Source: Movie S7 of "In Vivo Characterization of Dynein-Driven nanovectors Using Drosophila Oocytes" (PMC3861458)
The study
The authors inject 100 nm fluorescent polystyrene beads (fluospheres, FS) into living Drosophila oocytes and film how they behave. The beads carry, through a PEG spacer, peptides chosen as possible linkers to LC8, a light chain of the motor dynein. The paper states that dynein moves toward microtubule minus ends, which in this oocyte concentrate near the nucleus.

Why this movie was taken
It is part of a set testing whether dynein is needed for the beads' behaviour. Beads with a dynein intermediate chain peptide (FS-PEG-DIC; label in red, beads shown red-orange to white) were co-injected with P1H4, an antibody against dynein heavy chain. The caption gives a Tau-GFP oocyte (green, microtubules); other movies use nls-GFP (nuclei), and the round green bodies here might fit that better, so the green marker is uncertain. Single panel; in the paper's figures dorsal is up and posterior right, probably here too. 13 frames, one every 5 min; printed clock 00:27 to 01:27 (hh:mm), probably time after injection. Scale bar 25 µm.

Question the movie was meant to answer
Where are the beads in the oocyte over time when the anti-dynein antibody is present, and does their distribution change?

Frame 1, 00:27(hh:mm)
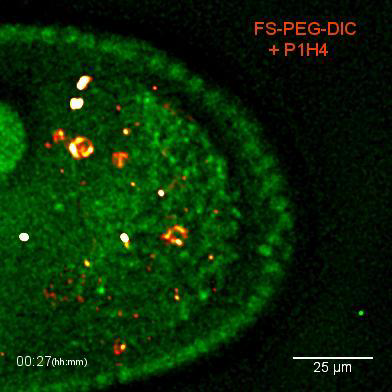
This is the posterior part of a Drosophila egg chamber, where a single layer of follicle cells wraps the oocyte. The large, evenly labelled nucleus at the anterior edge, at least 23 µm tall and cut by the field, is most likely a nurse cell nucleus, because it lies anterior to the granular, bead-filled ooplasm. The oocyte nucleus is not recognisable in this section. Labelled nuclei fit nls-GFP better than Tau-GFP; in the companion Tau-GFP oocyte the nuclei are dark.

In other work, dynein carries cargoes such as *gurken* mRNA along oocyte microtubules toward minus ends, which lie mainly near the nucleus and anterior cortex. The DIC peptide could let beads bind LC8 and so recruit dynein; P1H4, by binding the heavy chain that generates force, should block that transport. If dynein moves the beads, they should fail to gather near the oocyte nucleus, at the anterodorsal corner.

At 27 min the beads have entered the ooplasm and lie scattered from the anterior margin to the posterior cytoplasm. A column of bright clumps and a ring, about 30 µm long, already sits anterodorsally, where the companion oocyte without antibody also has beads at 30 min. The rings, 7–8 µm wide, are far larger than one 100 nm bead and than the 1–2 µm ooplasmic granules, so they are many beads together, perhaps around vesicles. Such aggregates may move poorly whatever dynein does, and one frame cannot separate blocked transport from transport that has barely begun.

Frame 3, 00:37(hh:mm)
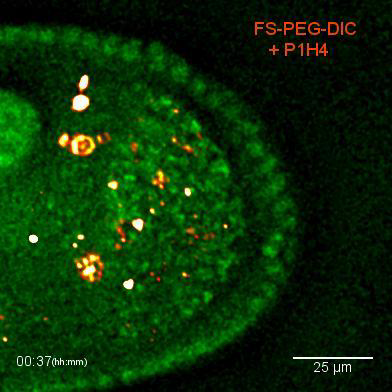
Over these ten minutes the ooplasm reshuffles its bead aggregates without visibly delivering them to the anterodorsal corner, where the oocyte nucleus should lie. In the central and posterior cytoplasm, specks and clumps change place and shape between frames. Slow cytoplasmic streaming, which in other work is abolished without kinesin-1 (PMC4580948) and even speeds up when dynein is inhibited (PMC5125753), could continue under P1H4 and is a likely cause. Five-minute sampling cannot reveal flow paths, though, and beads can leave the focal plane.

Aggregation probably continues too: a loose scatter of faint specks in the ventral cytoplasm becomes denser, then a bright cluster about 8–9 µm wide. Stirring could bring sticky beads together, and the bivalent antibody might crosslink dynein-associated ones.

The anterodorsal ring and the two clumps dorsal to it move only 1–2 µm, so cytoplasm there is probably quieter or the aggregates are held at the oocyte's anterior margin. The nurse cell nucleus's visible edge lies about 4–5 µm farther posterior, more than the 1–2 µm shift of the egg chamber's outline, so it nears the oocyte by its own movement or a change of section, not because beads travel. The anterodorsal column grows little, as expected if dynein is blocked, but this is not yet proof.

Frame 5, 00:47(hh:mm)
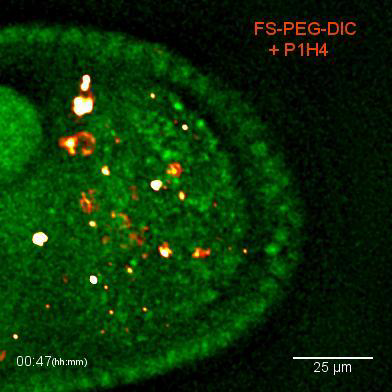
Streaming, or another form of stirring, keeps reshuffling the beads in the central and posterior ooplasm, still with no net gathering at the anterodorsal corner. Clumps there change so much every five minutes that few can be matched with confidence. The large ventral cluster is gone by 00:42, leaving faint specks, while a similar one appears about 18 µm more dorsally and then fades. It may have been carried there, or two clusters may have crossed the focal plane. This weakens my earlier suggestion of steady aggregation.

The anterodorsal ring and paired clumps again stay within about 1 µm, which supports quieter cytoplasm or anchoring, probably at the oocyte's anterior margin. The ring brightens, then becomes a dimmer, open arc; either its beads are rearranging or a hollow bead shell is being cut at another depth. The nurse cell nucleus also stays put, its edge moving less than 1 µm. The bead column at the anterodorsal margin covers about the same area as at 00:37. That is consistent with blocked dynein, but the stalled aggregates could simply be too large or tethered, and the oocyte nucleus itself is still not recognisable in the section.

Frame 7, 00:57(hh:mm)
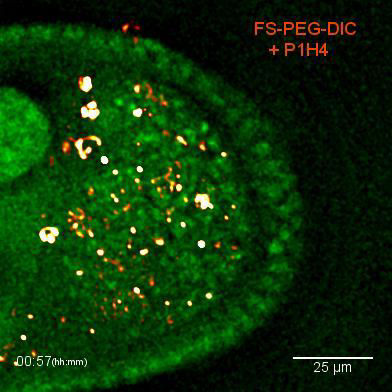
The oocyte still keeps its beads dispersed: many small, discrete ones now fill the central and posterior ooplasm to near its edge, while the anterodorsal aggregates gain no area. At 00:52 about 35 separate bead spots are visible, but by 00:57 there are about 75, and the bead outlines are crisper. That simultaneous change points to a focus or acquisition shift more than a sudden break-up of aggregates, so I would not read it as bead release. Stirring still reshuffles the posterior specks.

The sharper view resolves the larger dorsal clump into lobes, the ring into an open curl, and a compact mid-anterior clump into a small hollow body. This suggests bead coats around vesicles, or hollow aggregates. The mid-anterior clump and larger dorsal clump shift about 2–3 µm posteriorly, as does the edge of the nurse cell nucleus, while the egg chamber's outline moves 1 µm or less; shared drift therefore explains only part of this, and slow local movement at the nurse cell–oocyte boundary is possible. The absence of gathering at the anterodorsal corner fits dynein inhibition. In the companion oocyte without antibody, the bead share within 15 µm of the oocyte nucleus has already about doubled by 01:00. Specks just outside the dorsal follicle cells are probably leaked beads.

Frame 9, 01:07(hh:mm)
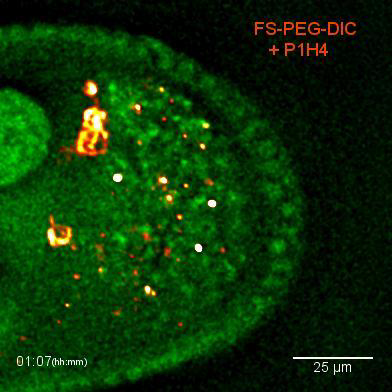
The oocyte's anterodorsal aggregates come together, while most other beads stay dispersed. The open ring breaks into a speckled cluster by 01:02, and by 01:07 it adjoins the larger dorsal clump in a honeycomb-like mass about 15 µm long, with a faint strand toward the smaller clump. Its hollow compartments could be beads coating packed vesicles, stuck together by the beads or perhaps crosslinked by antibody. A change in depth could also expose existing connections, so true fusion is unproven.

The GFP signal just posterior to this mass has been strengthening since 00:52 and now exceeds the surrounding ooplasm. It is still patchy, but could be the oocyte nucleus coming into the section. If so, the growing mass is perinuclear: about a third of the bead signal now lies within 15 µm of that spot, up from a fifth at 00:57. Residual dynein transport is therefore not excluded, although a shift of section toward these aggregates would give the same rise.

The mid-anterior hollow body gains a thin tail and moves about 3 µm posteriorly in two steps, while the dorsal clumps shift 1–2 µm. The nurse cell nucleus's edge hardly moves, so shared drift does not cover this motion; slow local flow is likelier. Small specks thin out again by 01:02, supporting a temporary focus or acquisition change at 00:57.

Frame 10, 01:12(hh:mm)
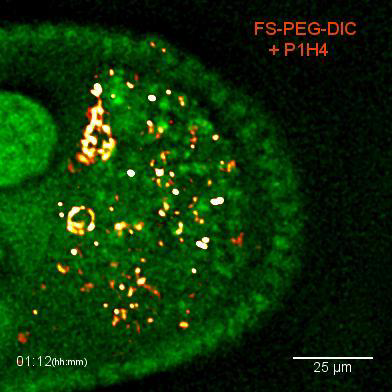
The oocyte still carries its beads about, with most of them remaining far from the anterodorsal corner. The mid-anterior hollow body, if it is the same one, travels about 8 µm posteriorly and dorsally. Isolated bright clumps farther posterior shift 2–4 µm in a similar direction, while the nurse cell nucleus's edge and the dorsal clump move only about 2 µm posteriorly. Some motion is therefore shared drift, but the excess probably reflects local flow: 8 µm in five minutes is about 27 nm/s, roughly twice the mean flow of 14–15 nm/s measured in other stage 9 oocytes (PMC4580948) and far below the 0.5–0.8 µm/s of dynein-dependent mRNA particles (PMC5125753). The step does bring the body nearer the anterodorsal corner, so a brief motor-driven run is not excluded.

That body now shows as a nearly complete ring, supporting beads around a vesicle or a hollow aggregate. Anterodorsally, the honeycomb mass remains joined and its strand to the smaller clump is clearer, making real attachment likelier. The GFP patch just posterior to them is now more distinct, about 12 by 7 µm, and is probably the edge of the oocyte nucleus.

Crisp specks reappear throughout the ooplasm, as at 00:57, so another focus or acquisition shift explains them better than aggregates breaking up. Most beads lie away from the nucleus, consistent with blocked dynein, but the anterodorsal mass adjoins it.

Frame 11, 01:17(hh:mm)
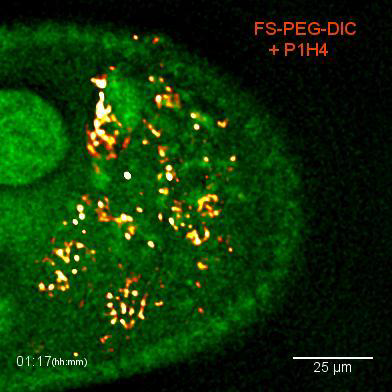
The oocyte nucleus now comes clearly into the section as a smooth GFP-filled body, about 10 by 15 µm, at the anterodorsal corner, with the honeycomb bead mass against its anterior side. It is far smaller than the 30 µm nurse cell nucleus, whose edge lies about 3 µm farther posterior. The follicle cell nuclei blur at the same time, so the section has probably shifted.

The beads sit in looser groups rather than as isolated dots. The mid-anterior ring is gone from its place, with speck clusters nearby, and scattered ventral specks give way to a rounded cluster about 12 µm across. Two bright posterior clumps are replaced by open curls. A different section through the same aggregates probably accounts for much of this. Streaming may also contribute, but the ring cannot be traced, so I would not say it burst.

Along the nucleus, the honeycomb mass keeps its place but opens below and condenses into a bright rod above. A narrow gap now separates it from the smaller clump, weakening my case for attachment; that clump shifts dorsally by about 2–3 µm. One compact central clump moves only about 1 µm, so stirring is uneven. Beads do adjoin the nucleus, but only about a fifth of the bead signal lies within 15 µm of it, as at 00:27. The dispersed majority remains consistent with blocked dynein.

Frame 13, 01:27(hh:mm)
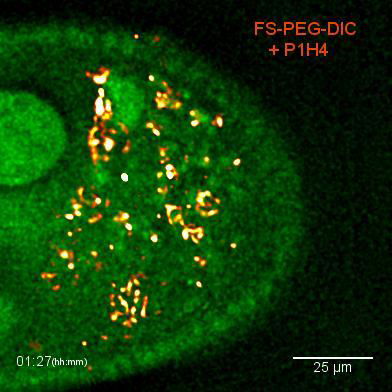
The oocyte now mostly rearranges its beads in place. The compact central clump shifts by only about 1 µm and the 12 µm ventral cluster stays put, so stirring looks weaker than around 01:12. Posteriorly, one curl closes into a nearly complete ring 7–8 µm wide and nearby specks become an open loop, fitting beads shifting around vesicles, hollow aggregates, or a changed section through them. The anterior-ventral groups thin out. The oocyte nucleus stays in view, and the honeycomb mass keeps its place along its anterior side, but its lower part opens around a bright clump.

The bead mass beside the nucleus is therefore persistent, yet it gains no share: about a fifth of the bead signal lies within 15 µm of the nucleus, the same as at 01:17. In the companion oocyte without antibody, the share near the nucleus rises from about a sixth at 30 min to roughly 60% by 90 min. This difference is what dynein-dependent gathering predicts when P1H4 blocks the motor, although it compares single oocytes in single sections.

At 87 min, most beads remain dispersed, compatible with dynein inhibition, while the anterodorsal mass could reflect the injection site, trapping at the anterior margin, or transport that happened before the antibody acted or escaped it.

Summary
In other work, dynein carries cargo along oocyte microtubules toward minus ends near the nucleus and anterior cortex, while kinesin-1 drives slow streaming. Here the DIC peptide should link beads through LC8 to dynein, and P1H4 should block the heavy chain.

At 00:27 the oocyte already holds beads scattered through its cytoplasm as specks, clumps and rings, including bright anterodorsal clumps. The large nucleus at the anterior edge belongs to a nurse cell. To 01:07 the oocyte reshuffles the central and posterior beads, while the anterodorsal ones stay in place and become a honeycomb mass. One hollow body, if it is the same one, moves about 8 µm by 01:12, faster than its surroundings, probably by local flow. By 01:27 beads sit in looser groups, curls and a 12 µm ventral cluster, moving less.

The oocyte nucleus emerges as a GFP patch beside the anterodorsal mass around 01:07–01:12 and is clear from 01:17. Follicle nuclei blur meanwhile and the visible bead area more than doubles over the movie, so the section changed, and apparent gains in beads or connections may partly reflect depth.

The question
With P1H4 present, most beads stay dispersed from 00:27 to 01:27. Their local arrangement changes greatly, but no lasting net movement toward the nucleus is visible. About a fifth of the bead signal lies within 15 µm of the oocyte nucleus's place at the start and at the end, with a temporary rise to over a third at 01:07. In the companion oocyte without antibody (Movie S2), this share climbs from about 17% at 30 min to about 60% at 90 min.

The comparison supports dynein-dependent gathering that P1H4 blocks, but cannot prove it: it sets one oocyte against one other, each in a single shifting section, there is no control-antibody oocyte, and large aggregates might not move anyway. Beads are not absent from the nucleus either: an anterodorsal mass adjoins it.

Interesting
The beads form rings 7–8 µm wide (00:27, 01:12, 01:27), much larger than the 1–2 µm granules of the ooplasm. They may surround vesicles or be hollow aggregates. Beads with PEG-OMe and no peptide also form a ring, about 5–6 µm wide, in Movie S1, so the DIC peptide and P1H4 are not required for ring formation. I am confident of the rings, unsure of their cores. Z-stacks with yolk and membrane markers would test this.

The anterodorsal mass persists for an hour and, once the nucleus is in view, lines its anterior side. Untreated beads also line this margin at 30 min in Movie S2. It could mark trapping at the anterior cortex, the injection site, transport before the antibody acted, or residual dynein activity. My confidence in its cause is low. Earlier imaging, a varied injection site and antibody dose, and a membrane marker would separate these.

Bead motion is uneven: the hollow body travels about 8 µm between 01:07 and 01:12, about 27 nm/s, while the clump above the anterodorsal mass shifts about 2 µm. Mean stage 9 flow elsewhere is 14–15 nm/s (PMC4580948), and dynein inhibition speeds streaming (PMC5125753), so flow may persist under P1H4 while some aggregates are anchored. My confidence is moderate for uneven motion, low for cause. Faster volumetric imaging with inert tracers, kinesin-1 loss and microtubule depolymerisation would test it. The nurse cell nucleus also advances about 13 µm posteriorly over the hour, against about 5 µm for the egg chamber's outline, so it either moves relative to the oocyte or is cut at a new depth.

